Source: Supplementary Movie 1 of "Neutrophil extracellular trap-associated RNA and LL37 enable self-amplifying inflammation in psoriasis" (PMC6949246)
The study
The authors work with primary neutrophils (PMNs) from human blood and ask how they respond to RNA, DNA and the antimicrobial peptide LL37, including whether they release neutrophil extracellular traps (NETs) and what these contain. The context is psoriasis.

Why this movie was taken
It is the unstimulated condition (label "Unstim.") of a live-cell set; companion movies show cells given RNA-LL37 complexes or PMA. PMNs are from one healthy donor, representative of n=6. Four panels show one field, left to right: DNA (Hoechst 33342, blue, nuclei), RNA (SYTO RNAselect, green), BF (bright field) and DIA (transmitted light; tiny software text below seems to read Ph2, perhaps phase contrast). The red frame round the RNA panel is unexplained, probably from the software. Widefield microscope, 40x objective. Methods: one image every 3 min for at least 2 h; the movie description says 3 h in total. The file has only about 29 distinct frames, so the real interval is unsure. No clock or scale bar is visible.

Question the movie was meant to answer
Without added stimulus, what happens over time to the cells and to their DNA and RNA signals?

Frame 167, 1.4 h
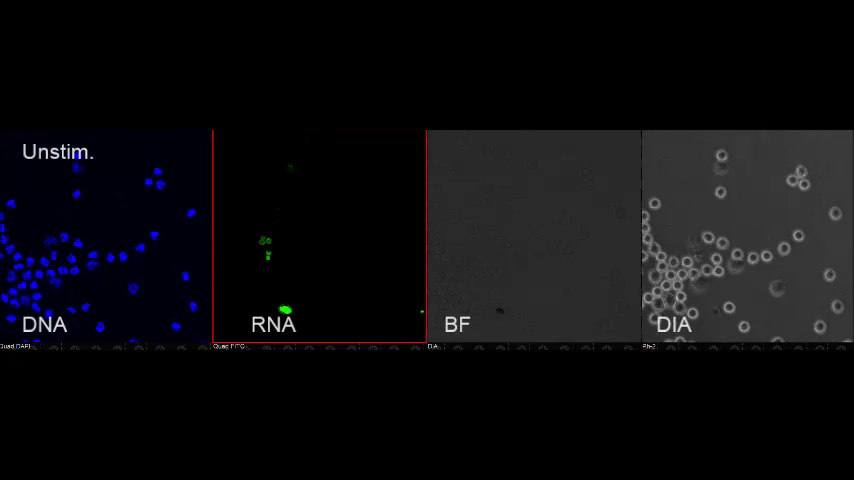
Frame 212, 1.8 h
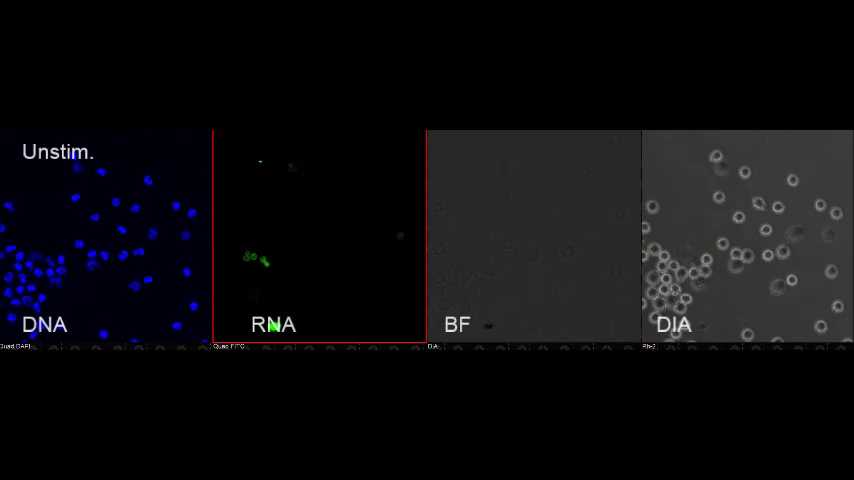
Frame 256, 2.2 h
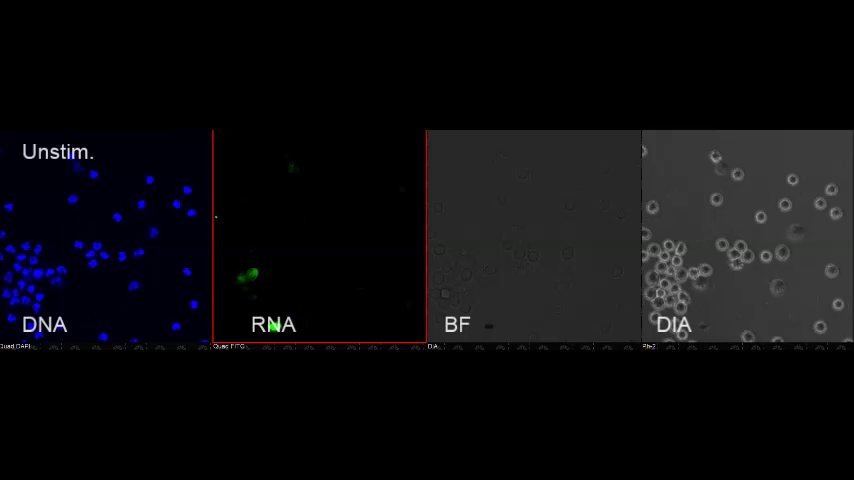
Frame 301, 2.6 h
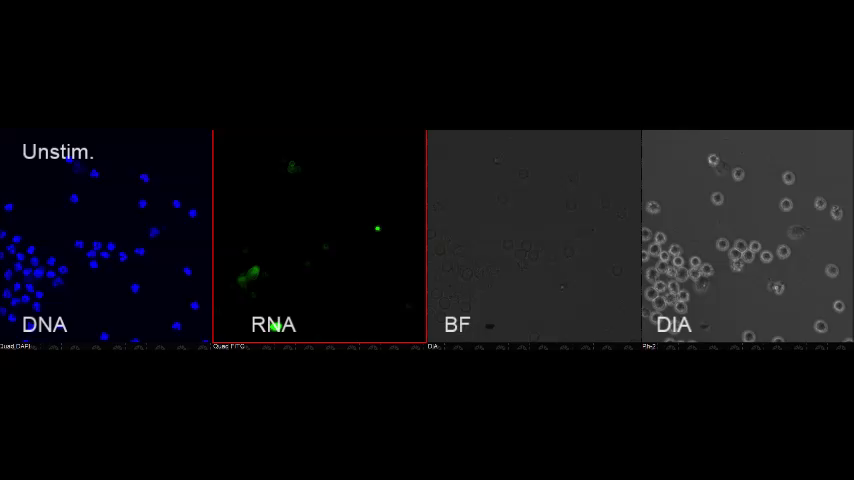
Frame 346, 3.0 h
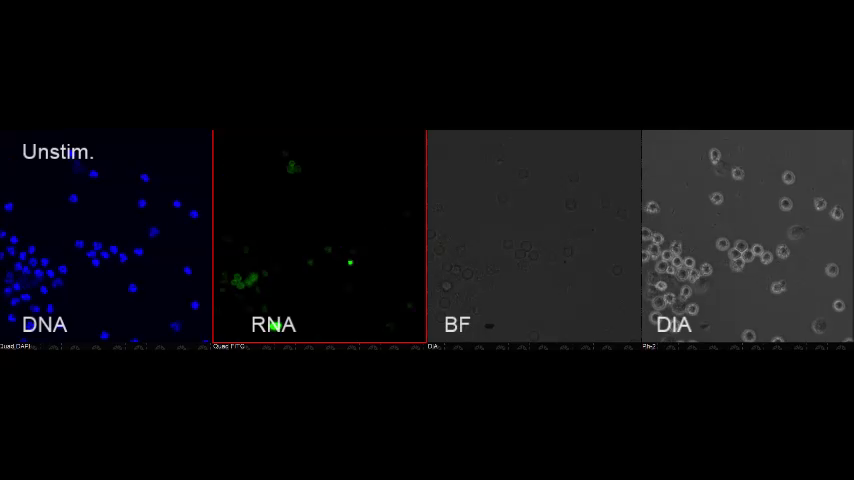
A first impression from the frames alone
Three cells that flattened at different times lose their broad, dim nuclei within the same half hour or so. Seen: the lower-left cell is spread from the first minutes, the older cell below the chain from about 0.8 h, and the chain cell from about 1.1 h. The chain cell's nucleus compacts at about 2.0 to 2.2 h, the lower-left cell's at about 2.2 to 2.4 h, and the older cell's at about 2.5 to 2.6 h. The lower-left compaction is missing from the running notes. Inference: if each cell ran its own spreading clock, the earliest to spread should contract first. The close timing instead suggests a shared cue, such as time since plating, accumulated light dose, medium change or a signal from dying cells. At least two other flat cells do not contract, so any cue is not sufficient. Three cells could coincide by chance, and the lower-left cell sits in a crowd where a neighbour could have replaced it.

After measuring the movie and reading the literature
Three flattened neutrophils round up nearly together
In one dish of unstimulated human neutrophils, three of six flattened cells rounded up and shrank their nuclei within a few recorded images of one another, but three cells are too few to rule out coincidence, and other cells became bumpy one after another over the same late period.

What cannot be shown comes first. A shared cue needs other donors, an unlit field and a death or adhesion marker; none is available. The companion movies are stimulated and crowded, and show no grouped contraction (0 of 2), but the detector missed one of three known cases.

What is seen is solid. Of six flattened neutrophils followed in this field, three change from a broad, dim nucleus to a small, bright one. Nuclear area falls by roughly a quarter to 40% and Hoechst peak rises by about 40-60%. The brightness midpoints are 2.18, 2.23 and 2.34 nominal hours, although the cells flattened at about 0.1, 0.8 and 1.1 h. The lower-left nucleus narrows in place, so a neighbour did not replace it. Focus and display are stable, and only these three of 29 tracked nuclei both shrink and brighten clearly. The minutes are uncertain: 25 distinct images span 3 h as described, or about 72 min at the stated 3-min interval.

What it means is open. The three times do not follow time since spreading, as the first reader said. But three random times fall this close in about 9-17% of draws, before allowing for choosing three of six flat cells. Of the other three, two stay broad and one fades while gaining RNA dye. A further cell flattens for the first time after the three contract, and four of 29 nuclei broaden over the same period. A general contraction cue is therefore not supported.

The contracted cells also turn knobbly. So do 10 of the 26 other tracked cells, most of them always round, from frame 256 onward; I scored these by eye, unblinded. The onsets are spread over the last 90 frames, about ten round cells remain smooth, and granular cells pass by as early as frame 122. This resembles piecemeal decline better than one shared moment. The paper's flow viability of about 98% after 4 h argues against ordinary ageing alone, leaving light or dye possible but untested.

The source paper neither describes nor plots this. The nearest paper opened stopped imaging at three hours because control neutrophils died spontaneously (PMC5423591). NETosis rounding involves swelling chromatin, the opposite nuclear change (PMC6138659).

Verdict: the timing is real in three cells; the shared cue cannot be told from chance, and late piecemeal decline is the likeliest setting.

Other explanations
1. Coincidence of independent contractions, about 35%. Three uniform times in the available 1.1-3 h window fall within 0.35 h in 9% and within 0.5 h in 17% of draws, before correcting for having chosen 3 of 6 flat cells after the fact. Not excluded.
2. A signal acting specifically on flat cells (for example from dying neighbours), about 10%. For: all three clean compactions among 29 tracks are flat cells. Against: D, E and F do not contract, (174,195) flattens afterwards, no spatial test with three cells.
3. Focus or display artefact, under 5%. Phase sharpness has no step at frames 227-301, median nuclei stay about 48-52 px2, and D and F stay broad in the same images.
4. C replaced by a neighbour, under 5%.
5. NETosis rounding, under 5%: chromatin would swell (PMC6138659); here nuclei shrink and brighten.
Each cell running a fixed clock from its own spreading: nominal intervals about 2.2 (C), 1.6 (B), 1.1 h (A) do not match, but with n=3 this is disfavoured, not refuted.

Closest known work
Nearest: PMC5423591 (opened). Live Hoechst imaging of human neutrophils, stopped at three hours because control cells then died spontaneously. Same: late unprovoked decline of control cells under Hoechst imaging. Differs: passages read give no timing for flattened cells or nuclear compaction. Left as new: only the near-coincident compaction of three flat cells with different spreading times.
PMC6138659 (opened): stimulated neutrophils flatten, then retract and round; but chromatin swells.
PMC6823194 (opened): UVA and blue light induce neutrophil chromatin decondensation; field-wide light cue, opposite nuclear change.
PMC10486724 (opened): classes of spherical and spread neutrophils; controls mostly spherical, no reversal in passages read.
PMC11468280, PMC10165398 (not opened; abstracts): Hoechst phototoxicity; rounding on partial loss of adhesion in other cells. Leads only.

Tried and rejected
Automatic compaction detection: misses A, doubtful hits in PMA, so no strong negative. Ring texture as a blebbing clock: jumps when neighbours enter the ring and in C shows no clear rise (9.6-13.4 throughout), so knobbliness rests on unblinded viewing. Area midpoints too uncertain to rank cells. D measured at the wrong centre in a check, discarded for the track in checks. (123,127), 62 to 52 px2, narrows slowly without brightening (peak ratio 1.02), not counted. A shared field-wide nuclear contraction was tested and not found: 3 of 29.

